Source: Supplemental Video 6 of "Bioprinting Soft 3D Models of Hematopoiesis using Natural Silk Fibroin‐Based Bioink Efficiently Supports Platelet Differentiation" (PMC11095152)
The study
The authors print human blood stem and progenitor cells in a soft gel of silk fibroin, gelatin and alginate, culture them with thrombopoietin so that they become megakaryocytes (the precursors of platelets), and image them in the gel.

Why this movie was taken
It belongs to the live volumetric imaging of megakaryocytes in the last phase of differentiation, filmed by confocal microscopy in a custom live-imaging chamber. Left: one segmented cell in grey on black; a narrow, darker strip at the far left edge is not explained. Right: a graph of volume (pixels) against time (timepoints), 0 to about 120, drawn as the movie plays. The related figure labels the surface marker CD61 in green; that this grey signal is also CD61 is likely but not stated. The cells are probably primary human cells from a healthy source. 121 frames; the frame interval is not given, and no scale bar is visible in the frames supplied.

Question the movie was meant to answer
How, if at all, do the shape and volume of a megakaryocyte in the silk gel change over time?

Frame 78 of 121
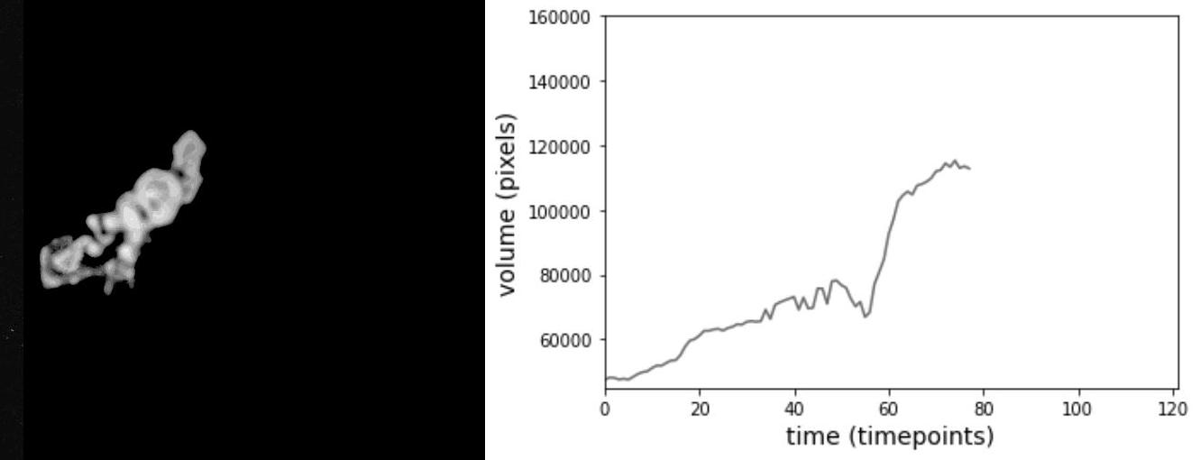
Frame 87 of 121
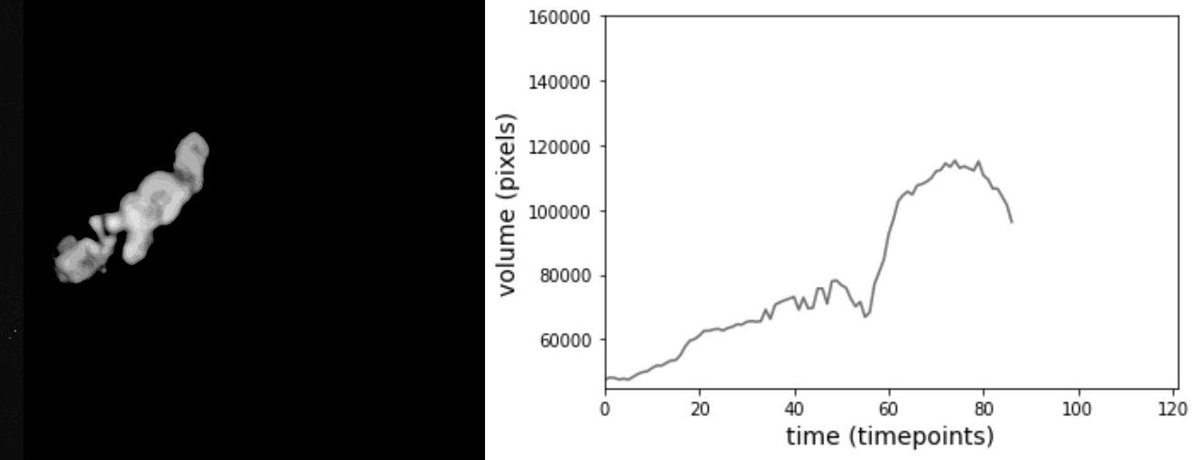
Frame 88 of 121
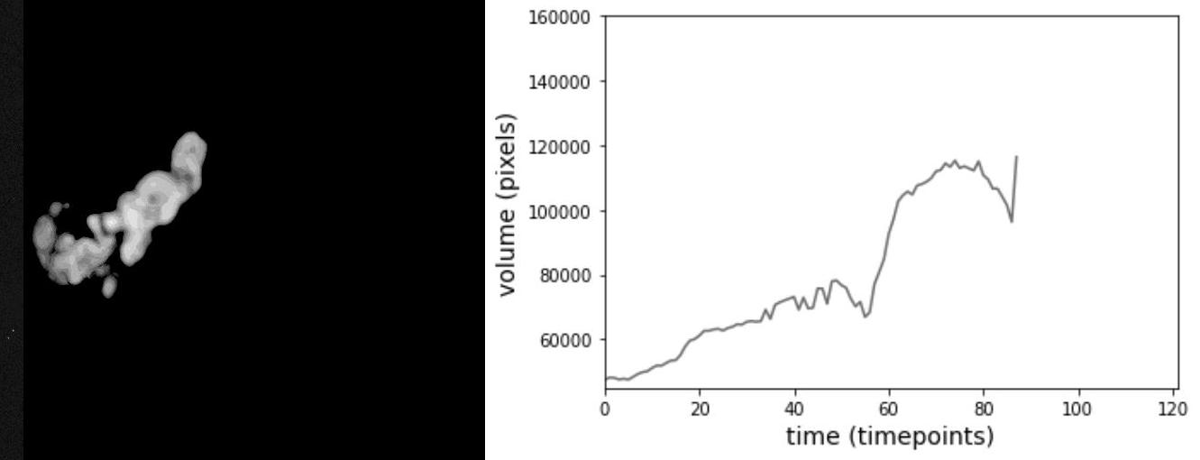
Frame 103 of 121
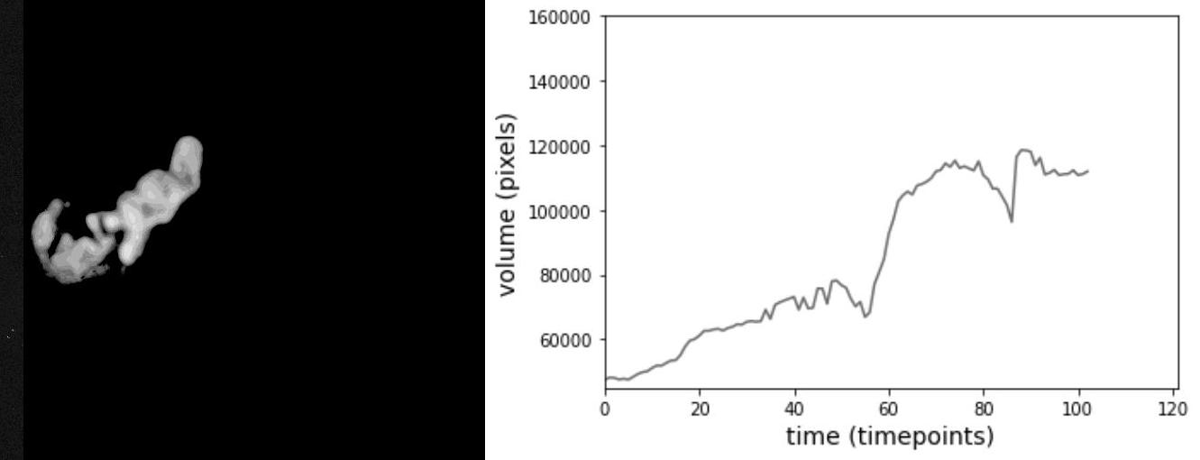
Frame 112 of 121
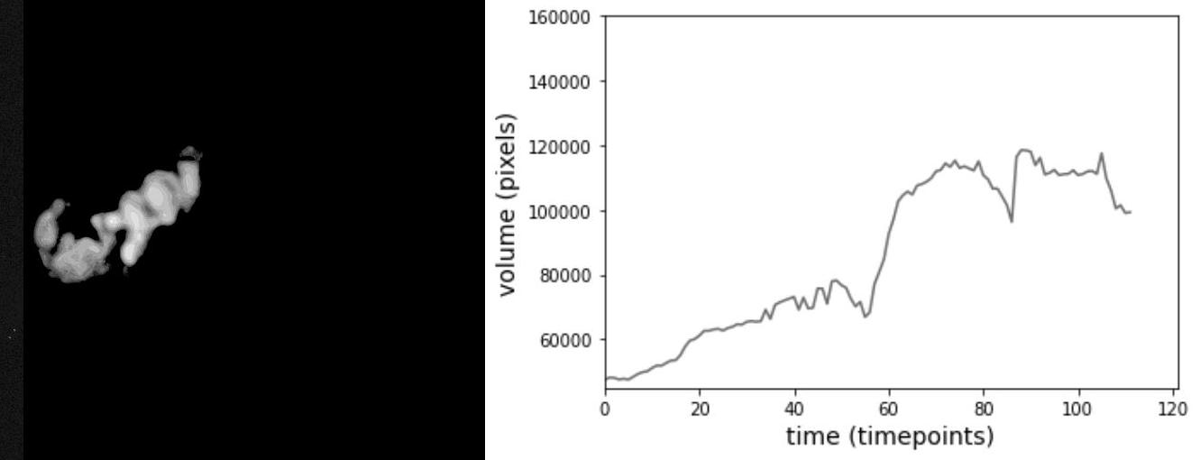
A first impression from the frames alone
The 'isolated oval' lies where the tip of the lost side finger had been. At frames 76–79 the ragged branch holds a side finger whose tip stays almost fixed. The branch then becomes a smooth blunt finger by frame 83. From frame 88 the oval appears, on and off, at essentially that tip's former position. A speck at the blunt finger's end and small bits along the far mass's edge lie roughly where the rest of the branch and its bridging strand had been. The notes did not link the oval to the earlier finger. Inference: the branch may have thinned or broken in place, leaving its tip in the gel as a platelet-like fragment, or the whole branch persisted below the segmentation threshold. Either reading makes the 'retraction' at frames 79–83 doubtful, and the first would be a candidate shedding event.

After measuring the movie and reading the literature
Platelet-making cell's side branch breaks up in place
In one filmed cell, a small oval lies where the tip of a lost side branch had been; the authors' own unsegmented images of that cell show separate bodies left there and mark them as released platelets, so the branch most likely broke up in place and the oval flickers because of the segmentation.

What cannot be tested comes first: depth, the raw stacks of frames 79-90, and cytoplasmic continuity between oval and cell. This is one branch of one cell seen in projection.

The observation is real. The side-finger tip is nearly still in frames 69-76, shifts a few pixels by frame 80, and is gone from frame 81. The oval appears in 8 of the 19 frames 88-106, two to five pixels from the tip's last position, and covers 81% of its area. Body drift over frames 70-100 is at most about 1.5 pixels. In 33 of 33 off frames the site is essentially black. Against simple identity, the oval is tilted 30-40 degrees differently.

Figure 5d shows the same cell as an unsegmented mirror image. The ragged branch in one panel becomes a smooth blunt finger in the next, with three bodies arrowed as platelets released from branching filaments. By landmark fits, two of the three lie near the two prong tips in both panels tested. When I jittered the landmarks, typical misses were about 5 pixels for one panel and 6-8 for the other. The third body matches neither tip. The best reading is that the trunk thinned or broke and left tips behind. The apparent retraction at frames 79-83 is then mainly detached material leaving the segmented object, although a thin tether or partial withdrawal is not excluded.

Segmentation probably explains the flicker. Methods describe connected-component labelling and removal of small objects, and in 8 of 8 on frames the oval touches the cell in projection at low threshold. At higher thresholds most contacts vanish, my gap test was uninformative, and the stated size cut-off does not fit this movie, so the exact rule is unknown. The plotted volume falls from about 115,000 to 97,000 voxels over frames 80-87.

One other cell was filmed over time. In Video 5 a shaft breaks near frame 50 and the piece stays put apart from field drift; this is a related but simpler break. Video 7 is this cell recoloured.

Whether the bodies are platelets is untested. Late panels show ballooned, dim-centred masses, and the oval looks several times larger than the paper's platelets, so preplatelet shedding and degenerative fragmentation both fit. Preplatelet shedding is established. The source paper already reports this event; what remains is a caution against reading retraction or volume from this segmented movie alone.

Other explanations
1. Branch persists as a continuous link below the segmentation threshold (about 8%). Against: panel 5 shows dark gaps. A thin tether would not be resolved there.
2. True retraction plus an unrelated particle (about 6%). Against: 2 tips matched by 2 bodies, and no isolated body in panel 4. For: the oval's different tilt, and the tip's leftward shift before loss. Part of the trunk may have withdrawn in any case.
3. Segmentation noise with no object (about 1%). Against: bodies in the unsegmented panels.
4. Same break-up but degenerative or light-induced fragmentation rather than platelet release (about 30%, compatible with the best explanation). For: ballooned, dim-centred, bright-rimmed masses in the late panels. Also size: about 8 x 5 micrometres by my rough scale transfer, roughly 120 cubic micrometres if an ellipsoid, against about 10-25 for platelets in Fig. 7c,e. Segmentation may enlarge it; a preplatelet would also fit. No viability, granule or tubulin label on this cell.

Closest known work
PMC11095152 (source, opened) is nearest: same cell, same event, arrowed as platelet release. Left as new: only the tip-by-tip match (2 tips, 1 branch) and the caution about the segmented movie.
PMC7614665 (passages read): shedding of large preplatelets as an established stage; mouse and iPSC work, not this gel.
PMC10572188 (passages read): mouse embryo live imaging of buds under 10 micrometres and longer proplatelets; in vivo.
PMC6211653 (passages read): intravital protrusions extend and retract, so retraction is a real alternative in general.
PMC8169123 (passages read): same group's silk model; no comparable live event in those passages.

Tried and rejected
Drift as the cause of the match. A dim oval hidden by display scaling: 33 of 33 off frames read 5 grey levels or less. Video 7 as a repeat: same data recoloured. Videos 8 and 9: rotations. First three-point fit of panel 5: 3-10 px residuals and bodies offset by about 9-11 px; replaced by 6- and 9-landmark fits, then jittered. Gap between oval and cell, on against off frames: uninformative by design.

